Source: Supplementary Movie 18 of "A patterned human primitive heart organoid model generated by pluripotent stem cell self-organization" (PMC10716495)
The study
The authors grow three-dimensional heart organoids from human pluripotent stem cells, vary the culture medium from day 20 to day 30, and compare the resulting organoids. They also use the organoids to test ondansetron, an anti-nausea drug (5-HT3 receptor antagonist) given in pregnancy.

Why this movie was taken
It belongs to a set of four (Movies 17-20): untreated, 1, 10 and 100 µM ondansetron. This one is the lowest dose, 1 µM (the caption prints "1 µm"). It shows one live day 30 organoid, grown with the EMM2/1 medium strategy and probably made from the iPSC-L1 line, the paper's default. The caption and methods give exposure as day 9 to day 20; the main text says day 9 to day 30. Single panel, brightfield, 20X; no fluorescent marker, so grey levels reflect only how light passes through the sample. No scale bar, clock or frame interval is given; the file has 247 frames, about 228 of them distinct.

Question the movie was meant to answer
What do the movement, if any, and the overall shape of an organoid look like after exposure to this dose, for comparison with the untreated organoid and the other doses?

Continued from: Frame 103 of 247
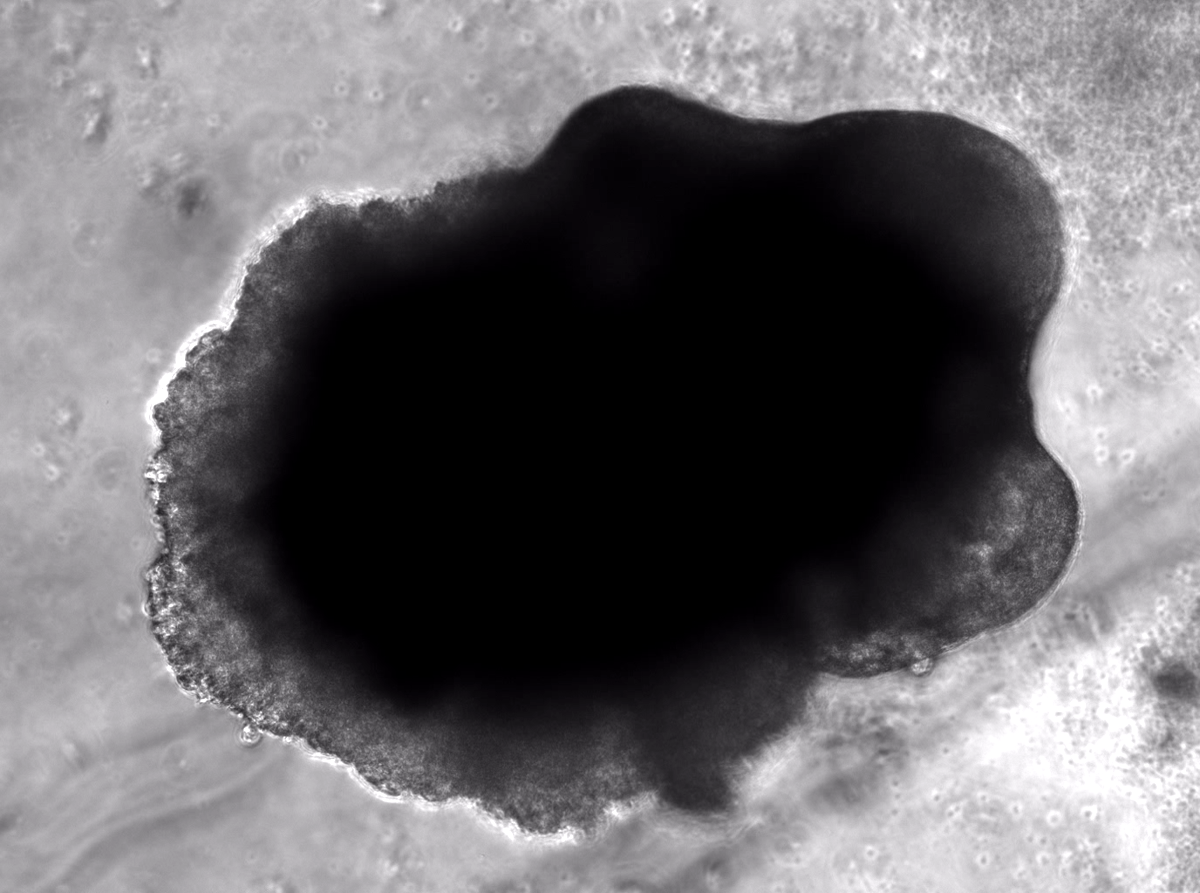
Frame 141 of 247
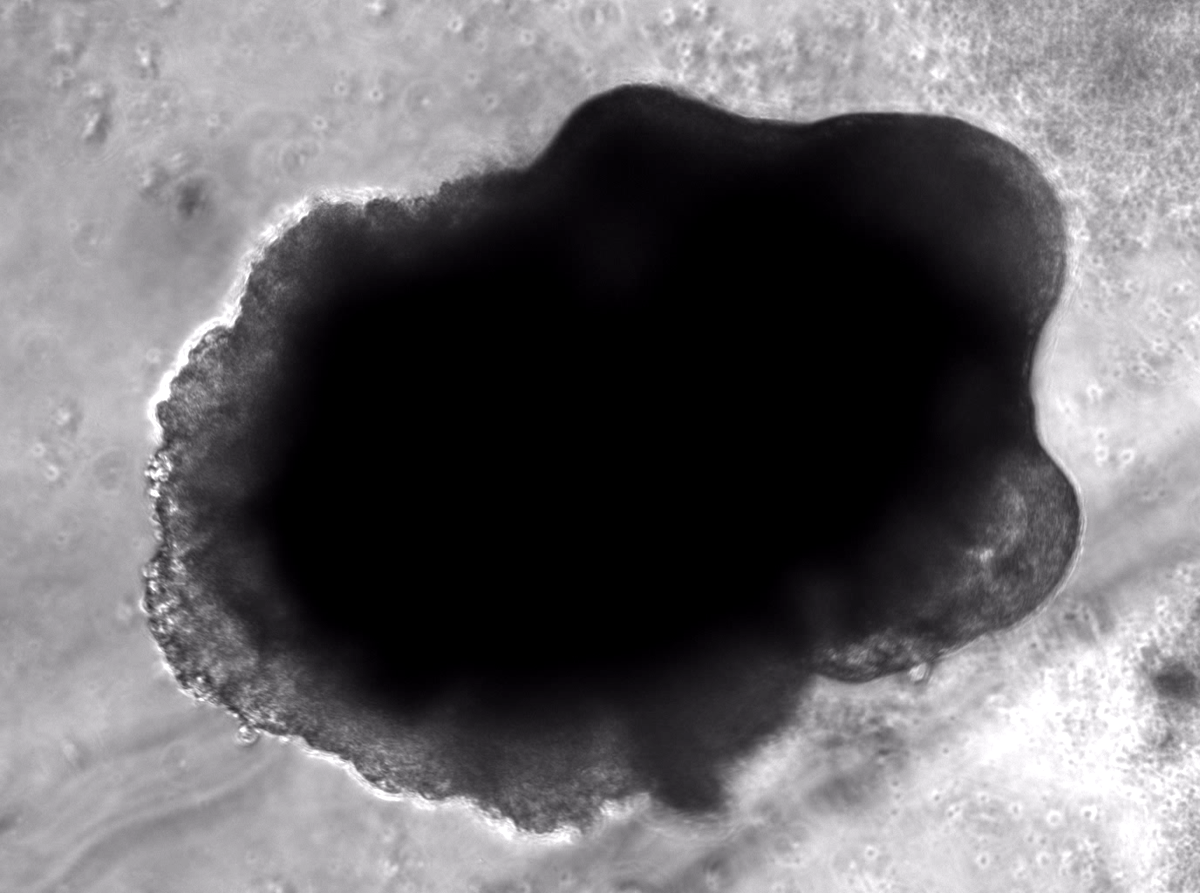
The organoid keeps beating in the same pattern, with no visible rundown, and is relaxing at frame 141. The cell or small cluster on the translucent lobe's lower border swings outward at 108 and again at 123, peaking at 109 and 124. It then rests through 138, swings outward at 139, is farthest out at 140 and is about halfway back at 141. The smooth lobe above dips and the dark projection shifts toward the ragged rim, as in earlier beats.

Onsets at 93, 108, 123 and 139 are 15 to 16 frames apart with none missed or added, so a single steady pacemaker is probably still in control. The lobe's texture is streaked at 139 and 141, on the way out and on the way back, probably because its tissue is moving fast as cardiomyocytes first develop and then lose force.

The three swings are equal in size to within about 2%, and the resting position matches that at 103, so the tissue recoils without accumulating strain. The outline is unchanged, and the small cluster on the ragged rim remains attached, giving no sign of remodelling or shedding.

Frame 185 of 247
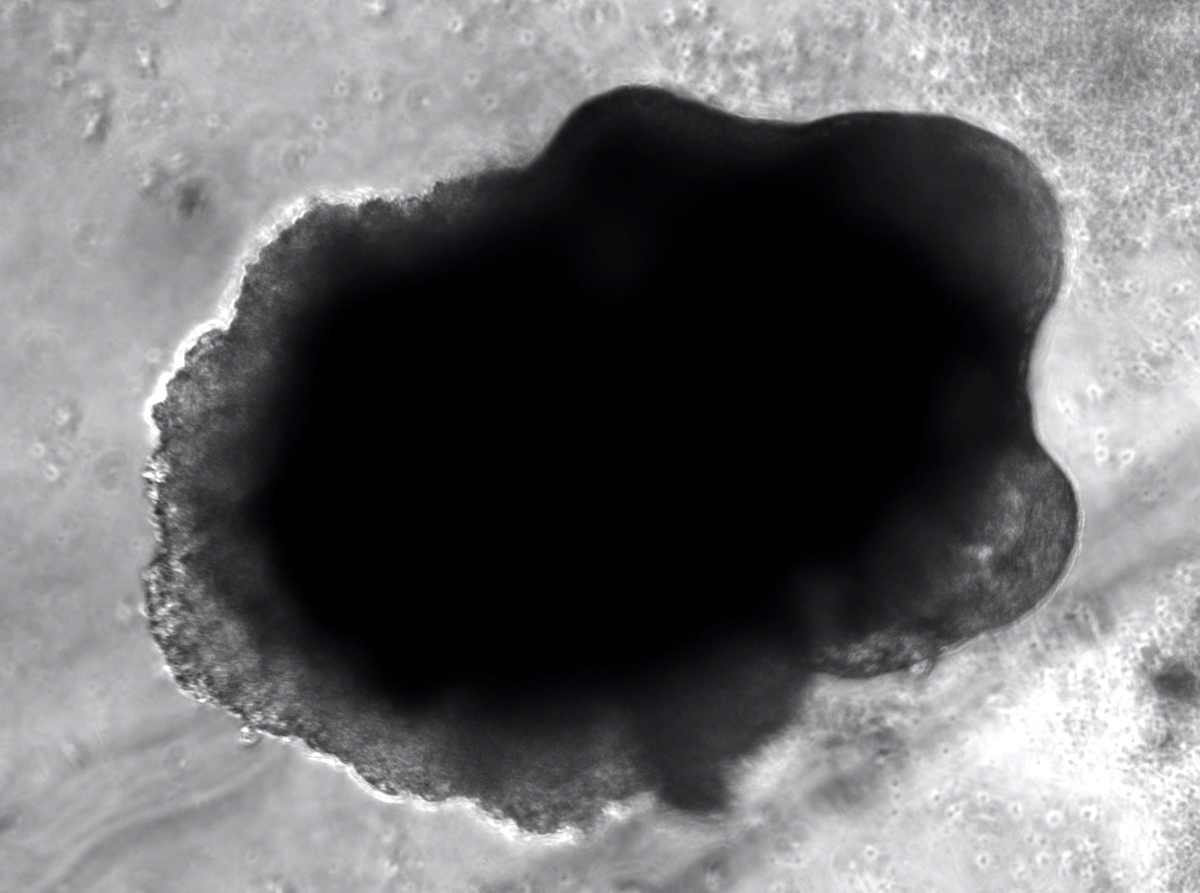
The organoid is still driven at the same pace, and frame 185 catches the start of another beat. The contraction of 139 to 141 is over by 142 to 143. The cell or small cluster on the translucent lobe's lower border then swings outward from 154, peaks at 155, and does so again from 170, peaking at 171. It is nearly back by 173 and holds from about 176 through 184. At 185 it smears again as the lobe's texture streaks. Cardiomyocytes have probably just released calcium and begun shortening.

Onsets at 139, 154, 170 and 185 keep the 15- to 16-frame spacing, and the swings keep their size. The pacemaker therefore shows no visible slowing, and contraction still takes only a few frames, so calcium release and re-uptake are probably sustained.

The resting outline and the cluster on the ragged rim are unchanged, giving no sign of remodelling or shedding. In other work, ondansetron blocks the repolarising hERG current in a concentration-dependent way (PMC13730583), but steady motion cannot exclude slower repolarisation, especially if the drug was withdrawn at day 20.

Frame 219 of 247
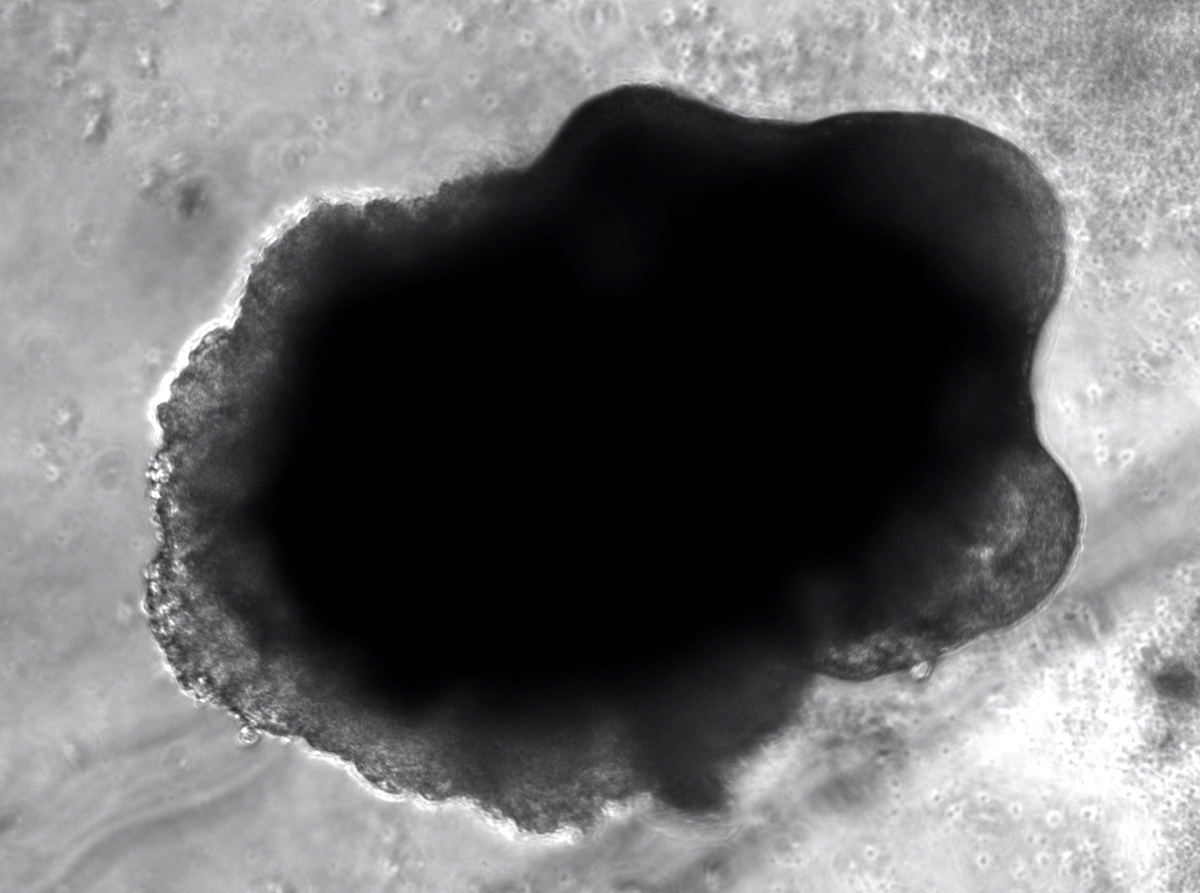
The organoid is still beating at its established pace, and frame 219 catches it relaxing just after another contraction. The beat that began at 185 peaks at 186 and is over by 189. Another starts at 201, peaks at 202 and has subsided by about 205. The tissue then rests through 215. From 216 the cell or small cluster on the translucent lobe's lower border swings outward, peaks at 217 and by 219 has come about two-thirds of the way back. The ragged rim has by then drawn most of the way inward, while the translucent lobe's outer edge is still slightly bulged and lags, as in earlier recoils. Cardiomyocytes have probably cleared much of their released calcium, letting the stretched tissue spring back.

Onsets at 185, 201 and 216 are 16 and 15 frames apart, so the dominant pacemaker shows no visible drift, and the quiet pauses give no hint of extra beats. The resting outline and the clusters on both borders are unchanged, so repeated contraction is not visibly remodelling or shedding tissue. This shows sustained contractility after 1 µM ondansetron, not whether the drug altered it.

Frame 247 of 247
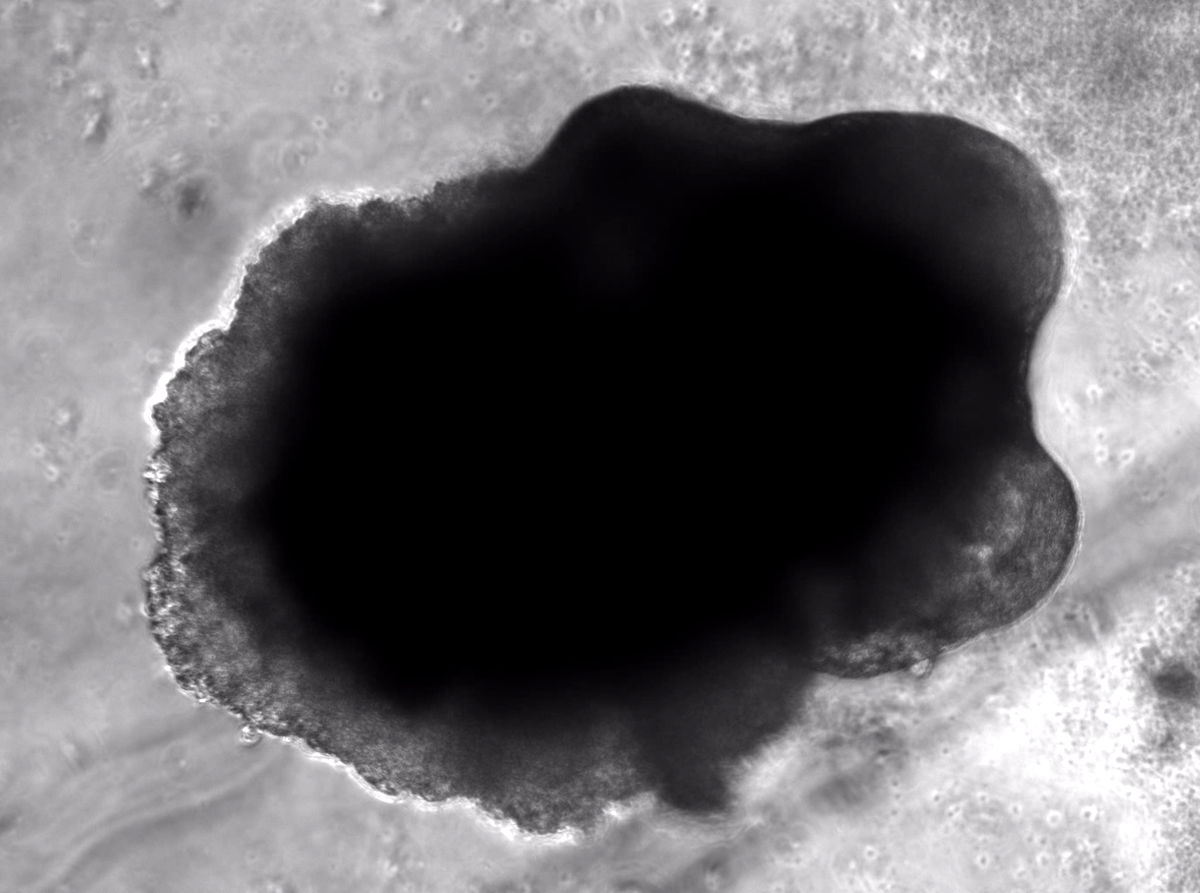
The organoid completes one more beat and ends the movie at the onset of another. It finishes relaxing by 220 to 221. The cell or small cluster on the translucent lobe's lower border then swings outward at 232, peaks at 233, is halfway back at 234 and near rest by 236, and holds through 246. Cardiomyocytes have probably shortened together, cleared their calcium and let the stretched tissue recoil, as in earlier beats.

At 247 the lower border smears and shifts slightly outward and the ragged rim moves outward with it, about an eighth of a full swing, just as at the starts of earlier beats. This onset comes 15 frames after the one at 232, which itself falls fourteen periods of 15.5 frames after the one at 15. One dominant pacemaker therefore probably controls the tissue throughout.

The lobes and ragged rim keep their shape, with no visible remodelling or shedding. After 1 µM ondansetron, this organoid is intact and beats steadily; whether rate, force or repolarisation changed needs the untreated organoid, replicates, a time scale and electrical recordings.

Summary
This organoid is an electrically coupled muscle. Pacemaking cardiomyocytes probably fire an action potential, and calcium release shortens the tissue until re-uptake lets it recoil. The movie shows only the mechanical result. Recording began during a beat, with tissue farthest displaced at frame 2. Fifteen complete beats follow, peaking near frames 16, 32, 48, 63, 78, 94, 109, 124, 140, 155, 171, 186, 202, 217 and 233. The mean period is 15.5 frames; the interval from 16 to 32 is about one frame longer than the rest, perhaps a fault of recording. No beat is missed or added, and at 247 a sixteenth is starting.

Each contraction lasts about three frames at half height, a fifth of the cycle, and moves the border by at most about 1% of the organoid's long axis. The visible border swings the same way round, so about three-quarters of the motion is a turn of roughly 0.7 degrees plus a small shift; the rest is local deformation. The ragged rim and the translucent lobe both move outward while the top of the smooth lobe dips. Everything recoils to the same diastolic position. Size, outline and swing amplitude do not change lastingly.

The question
After 1 µM ondansetron, this organoid beats spontaneously and regularly, with small, brief contractions. It is compact and lobed, with smooth lobes on one side, a ragged granular rim opposite and one translucent lobe. The movie answers the descriptive question clearly: frames 62-65 show a complete beat, 67-76 rest and 78-80 another beat.

The companion movies give a partial comparison. The untreated organoid beats every 12.0 frames, this one every 15.5, the 10 µM organoid every 25.6 and the 100 µM organoid every 43-44. If all four were recorded at the same interval, beating slows as dose rises, but no interval is given. Motion lasts about three frames at half height in the untreated, 1 and 100 µM organoids and about seven at 10 µM, so duration follows no simple dose order. The untreated organoid is also compact, with a granular side and translucent patches, so those features are not specific to the drug. With one organoid per dose and no time or size scale, neither a drug effect nor its absence is established; border motion does not measure force or repolarisation.

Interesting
The surface is polarised: smooth lobes face a ragged, granular rim. An epicardium-like covering may be incomplete, or stromal or damaged cells may collect on one side. The difference is clear and its cause uncertain; no shedding was seen, and the untreated organoid also has a granular side. Staining for WT1, TNNT2, vimentin and cell death, in treated and untreated organoids, would test it.

The organoid mostly turns as it contracts. The muscle may twist the tissue, as a helically arranged wall would, or it may pull against uneven contact with the dish and turn as one body. I am confident about the turn but not its cause. Imaging TNNT2-labelled fibres in three dimensions, and filming a freely floating or embedded organoid, would separate these.

The two sides relax differently. The ragged rim and lower border recoil within about two frames, the rim slightly overshooting, while the translucent lobe's outer edge and the side of the smooth lobe sink back over several more without overshoot. Late relaxation of local muscle, or a softer, perhaps fluid-containing wall, could explain this. The lag recurs beat after beat; its cause is uncertain. Fast calcium imaging alongside wall motion, with optical coherence tomography for fluid, would show whether a late calcium signal or a chamber accompanies it.

